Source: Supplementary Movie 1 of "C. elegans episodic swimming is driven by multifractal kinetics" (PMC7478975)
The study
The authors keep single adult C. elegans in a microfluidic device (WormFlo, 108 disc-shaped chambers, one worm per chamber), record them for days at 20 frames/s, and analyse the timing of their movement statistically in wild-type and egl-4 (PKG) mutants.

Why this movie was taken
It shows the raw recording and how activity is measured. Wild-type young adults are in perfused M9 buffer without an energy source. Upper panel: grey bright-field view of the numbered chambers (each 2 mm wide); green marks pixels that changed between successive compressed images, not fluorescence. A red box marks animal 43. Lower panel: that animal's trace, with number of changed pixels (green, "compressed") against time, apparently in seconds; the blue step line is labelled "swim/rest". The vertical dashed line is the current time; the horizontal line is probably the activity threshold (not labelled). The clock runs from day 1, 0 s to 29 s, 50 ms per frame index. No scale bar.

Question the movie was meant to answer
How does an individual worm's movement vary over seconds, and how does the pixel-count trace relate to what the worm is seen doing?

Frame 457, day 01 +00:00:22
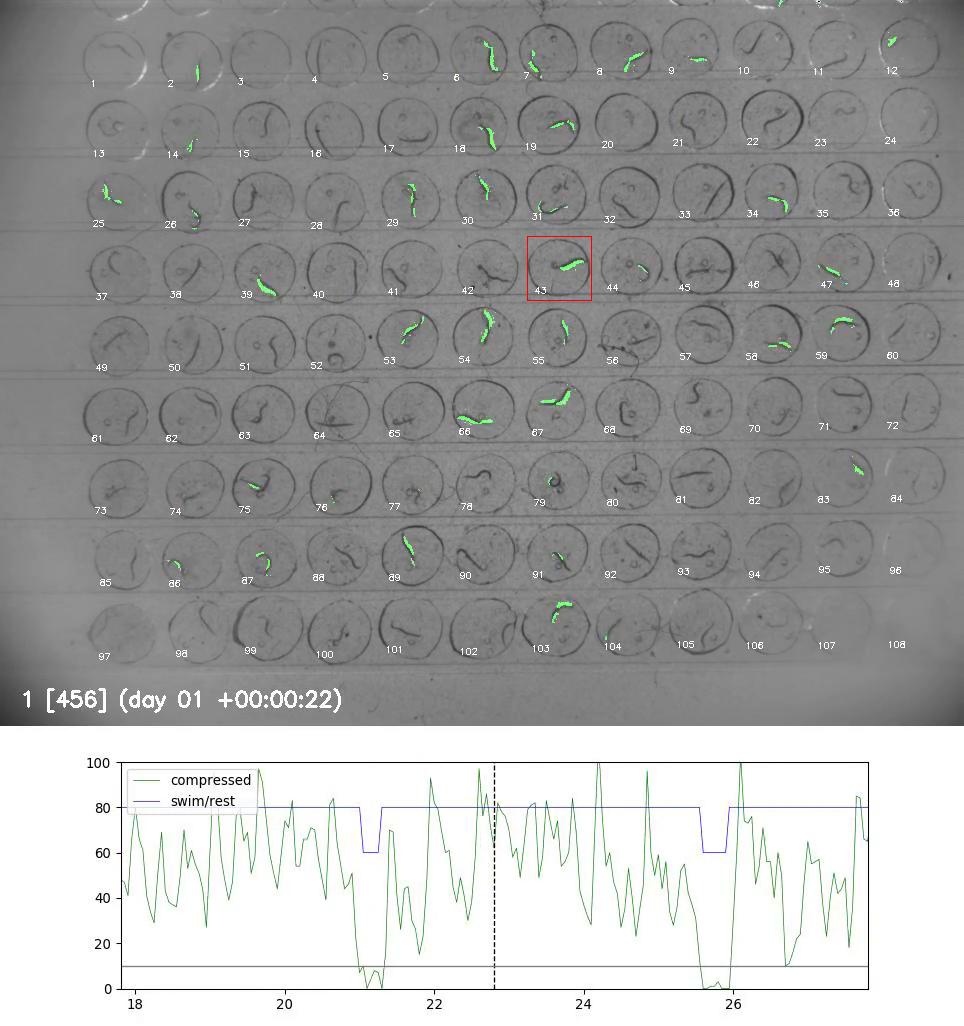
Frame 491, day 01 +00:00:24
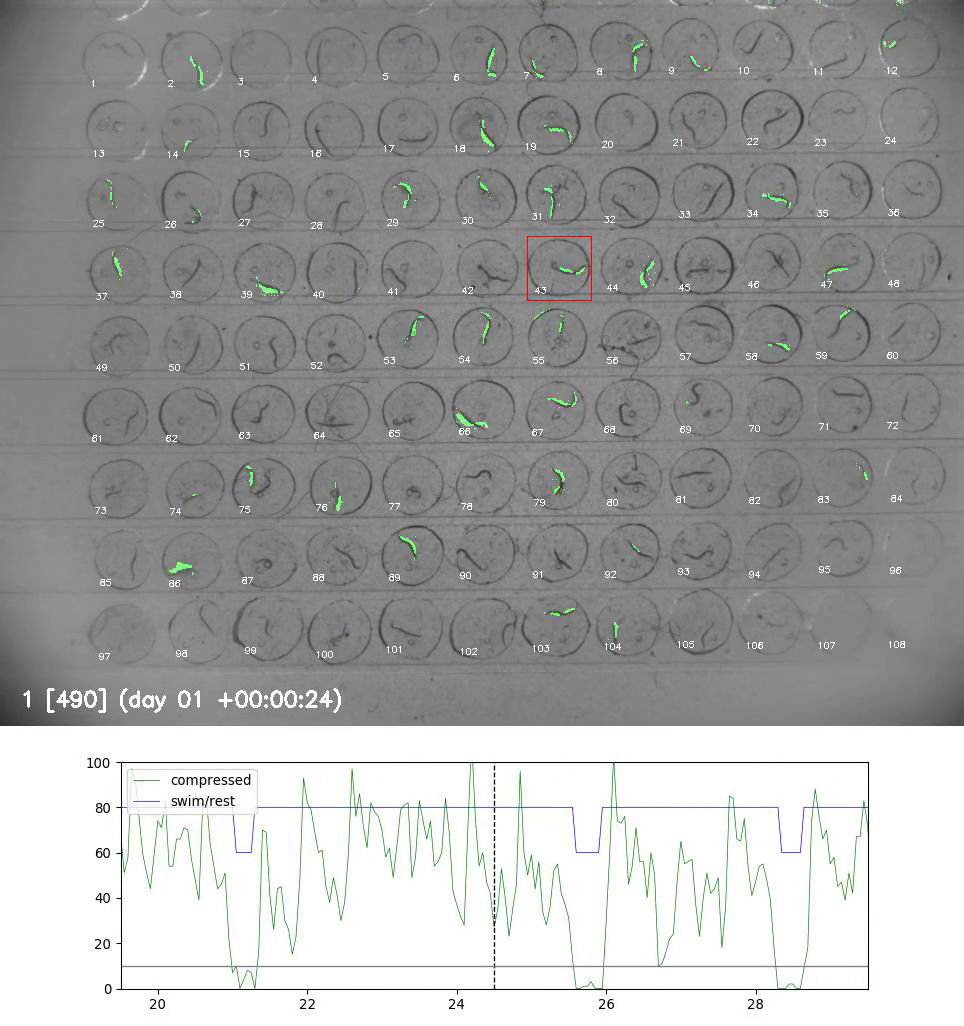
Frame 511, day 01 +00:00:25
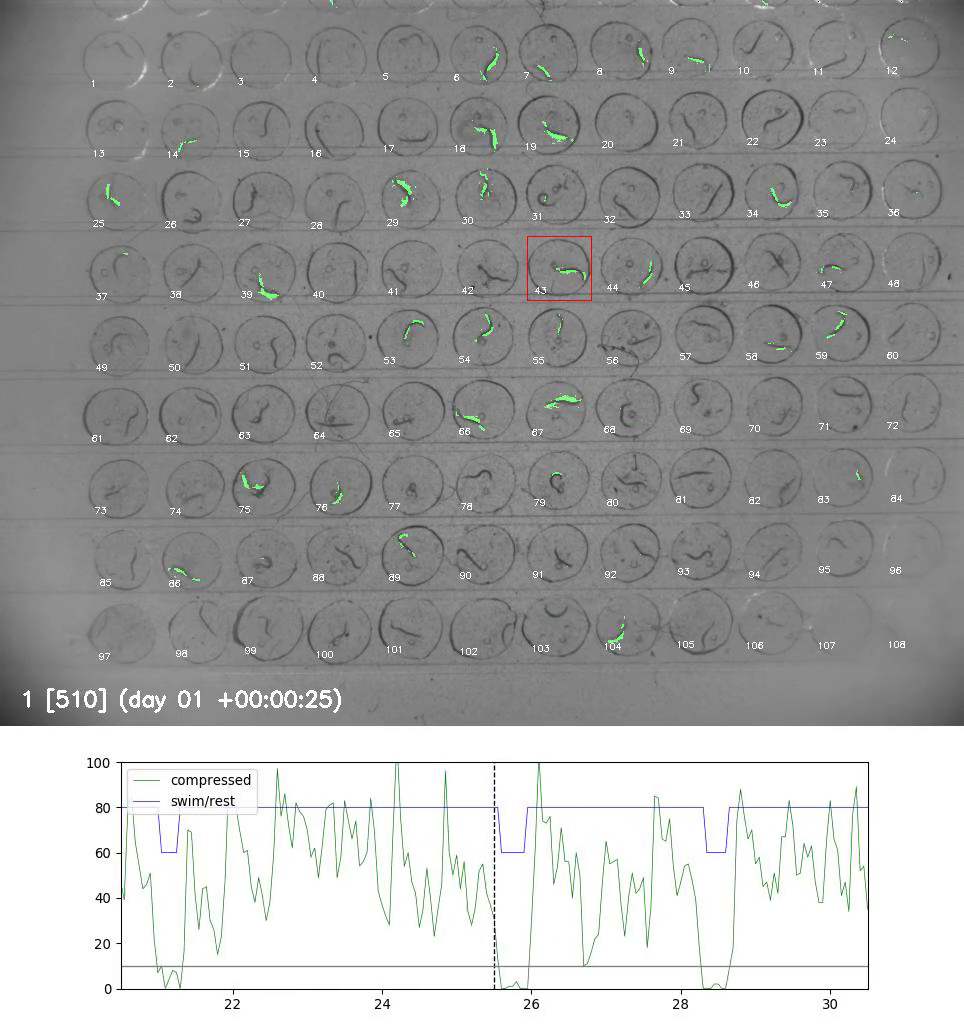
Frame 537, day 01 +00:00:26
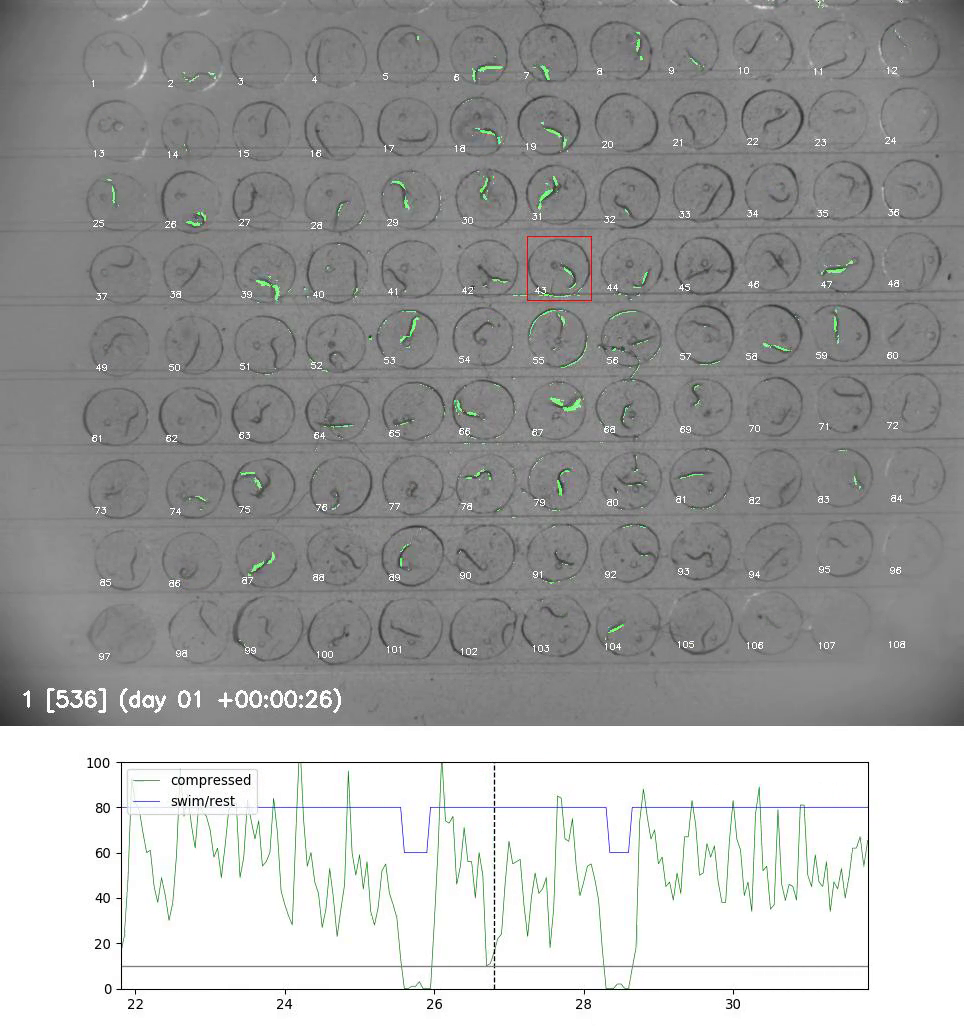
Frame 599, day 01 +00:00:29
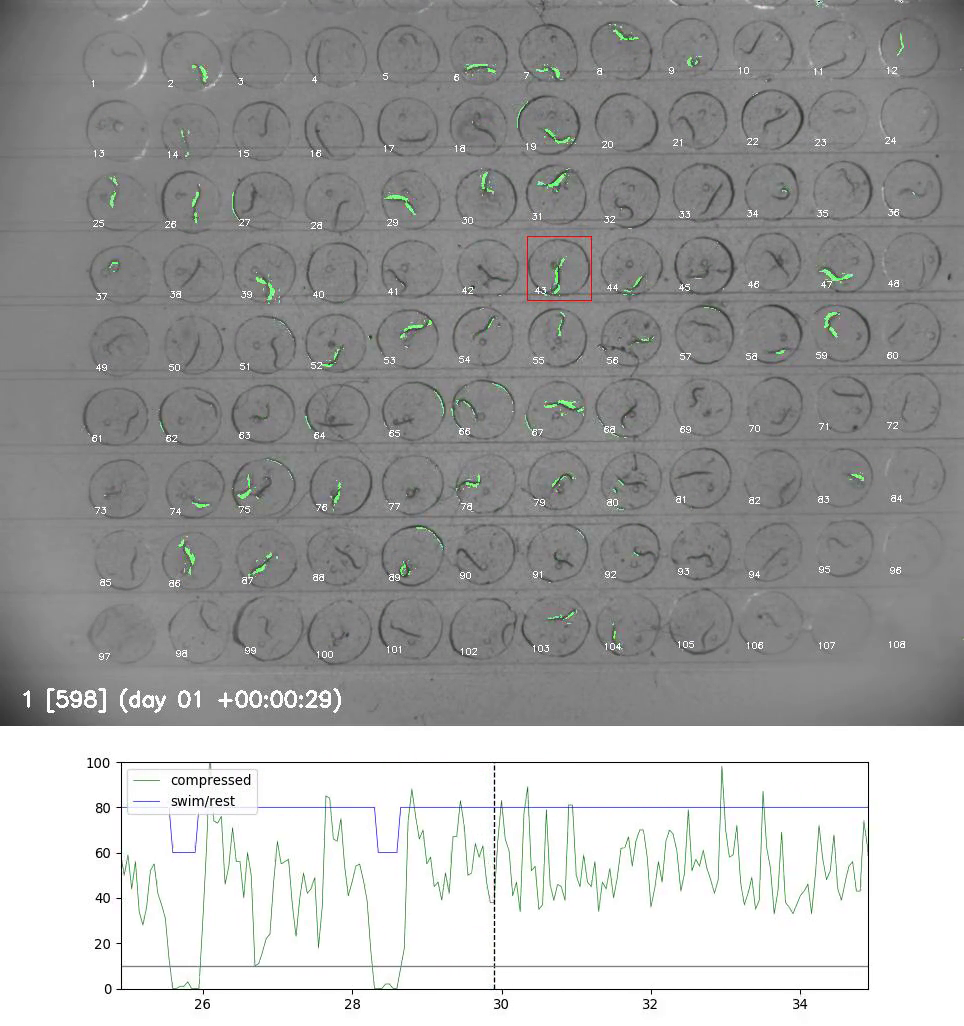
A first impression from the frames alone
Several neighbouring worms in one row become active together after chamber walls register change. Chamber walls register change from about 26.5 s, and worm 78 starts swimming at about 26.8-27 s after almost 27 s in one posture. By about 28 s roughly five or six adjacent chambers between 75 and 80 carry changed pixels, whereas that row usually showed one to three movers. Touch-sensitive neurons are known to respond to vibration, and a local flow or mechanical pulse could reach chambers along one row, so this may be arousal of resting worms. Against it, 88, 90 and 101 do not wake, and the wall changes at 6.6-8.6 s produced no equally clear row response. Some small marks may be image shift rather than movement.

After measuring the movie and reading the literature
Few worms, not a row, start during jolt
When the recording briefly shook, two resting worms in different rows began moving within 0.2 seconds, but most of the supposedly awakened row was already moving, so the row did not wake as a group.

The first reader proposed that a vibration or flow pulse woke several neighbours in one row of chambers. The tests run on that row went against it, and the decisive experiments (repeat jolts, controlled taps, touch-blind worms) cannot be run here.

The jolt is real. From 26.55 s the image trembles for about 1.5 s, roughly twenty times the calm level, and chamber rims flash across the device, only weakly in this row. Similar tremors occur at 6.6-8.7 s and, weakly, about 14-15.3 s. Tremors put green outlines on still worms: 78 showed them in the first without changing posture, and 80 and 81 flash in both large ones.

Of the six chambers named, 75-80, only one, 78, starts sustained motion at the jolt. Worm 79 swims on and off throughout; 76 restarted at 22.1 s, 75 was moving steadily by about 24.2 s, and their neighbour 74 restarted at about 25.5 s; 77 only twitches. Across the device, restarts in the same row are no closer in time than chance (1 pair within 2 s, 1.1 expected). Against this reading, the row's rise at the jolt is the largest in the comparison and frames with five or more movers go from under 10% to 72%; but most of that rise began from 22.5 s.

Two individuals deserve a note. Worm 78, still for nearly 27 s, is unchanged at frame 535 and re-bent by 538-539. Worm 26, in another row, quiet for about 2 s, begins a large movement at the first marks. I missed 26 at first. Two of eleven restarts after at least 2 s of rest fall within 0.3 s of this jolt: P=0.004 alone, 0.045 over three jolts, and 0.34 with a 1 s window. These are post hoc choices. No such restart fell in that window at the other jolts, 78 ignored the first, and 67 of 68 chambers quiet for 5 s, some perhaps empty, did not wake. Arousal of these two is possible but untested; 26 shows no visible latency.

Movie 5 lacks a comparable jolt and Movie 2 is too fast a time-lapse. No bubble passed.

The authors describe accidental shocks causing ripples that mimic swimming and overwrite those frames. Mechanical arousal of quiescent adults in microfluidic chambers is known (PMC6834590), and vibration arousal through touch neurons in isolated worms too (PMC7057961).

Verdict: jolt and 78's start confirmed; row awakening rejected. What remains, inferred, is that overwriting shaken frames would not remove true knock-triggered restarts, checkable against every detected ripple in the full recording.

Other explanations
(a) Jolt aroused 78 and/or 26 (about 0.45). For: 2 of 11 restarts after >=2 s rest lie within 0.3 s of this jolt, P=0.004 alone, 0.045 over three jolts. Against: 0 such restarts in the same window at the other two jolts, 78 ignored the first one, 67 of 68 chambers quiet for 5 s did not wake, pooled P weakens to 0.08-0.34 with other rest lengths or windows, and 26 starts at essentially the frame of the first marks (no visible latency) after recent tip movement. Choice of window was post hoc.
(b) Chance (about 0.5): the counter-evidence above.
(c) Row-specific flow or pressure pulse (about 0.03). Against: jolt covers all rows and is weak in row 7; 26 is in row 3; 74-76 restarted earlier; 73, 80-82 and 84 made no sustained movement.
(d) Row count wholly image shift (about 0.03). Against: 74, 75, 76, 78, 79 truly change posture; applies to 80 and 81.
(e) Codec hid an earlier start by 78 (about 0.05): Fig. S6 says compression truncates activity, but posture is identical to frame 535.
(f) Passing air bubble (about 0.01): now tested; mean intensity of each row-7 chamber departs at most -0.59 to +0.88 grey levels over frames 520-600, and the largest drop in any chamber in the movie is 1.15, against a drop of roughly 15 in Fig. S4E (intensity scales may differ).

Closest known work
Nearest opened: PMC6834590, quiescent adults in microfluidic chambers become active after pressure-valve pulses, quiescent animals less so to weak pulses; image artefact of about 2 s. Same: mechanical arousal in a chip with a movement artefact. Differs: controlled stimulus, large n, animals in contact with valves. PMC7057961 (opened): isolated worms in WorMotel wells respond to 1 s, 1 kHz vibration via touch neurons; EGF-overexpressing mec-4 worms do not respond. PMC6025516 (opened): vibration-evoked reversal with AVA calcium response on plates. PMC2834598 (opened by keyword): swim/quiescence genetics in liquid; no passage on mechanical stimuli found in its body. PMC6162336 (abstract only): mechanical arousal via FLP-20. Source PMC7478975: ripple artefact and spontaneous episodes. Left as new: only the untested possibility that accidental knocks restart a few swimming worms and so enter the residence-time data.

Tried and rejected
Row step in nine rows over sliding windows: maximum at the jolt but rising from 22.5 s. Other rows: rows 1 and 2 fell (-1.36, -1.46), row 3 rose (+0.97), sum -1.69 (null 5-95%: -3.21 to 2.33), so no detectable device-wide arousal or arrest. Same-row clustering: none. Restarts near jolts with rest 1-5 s and windows 0.3-1 s: P from 0.004 to 0.65 depending on choice. Worm 2 also moved from about 26.5 s but after only about 1 s of rest and marks begin just before the main jolt. 86 and 103 restart at 28.2 s, late, after stopping around or before the jolt. Bubble: none. Total activity after jolts: 1 s means within or near the usual range, lowest 2047 at 28-29 s. Duplicate frames: none. Ripple frequency not interpreted. My earlier statement that 78 was the only worm whose start fits the jolt was wrong and is withdrawn. Positive control: the onset detector recovers 78, 76, 74 and 26.

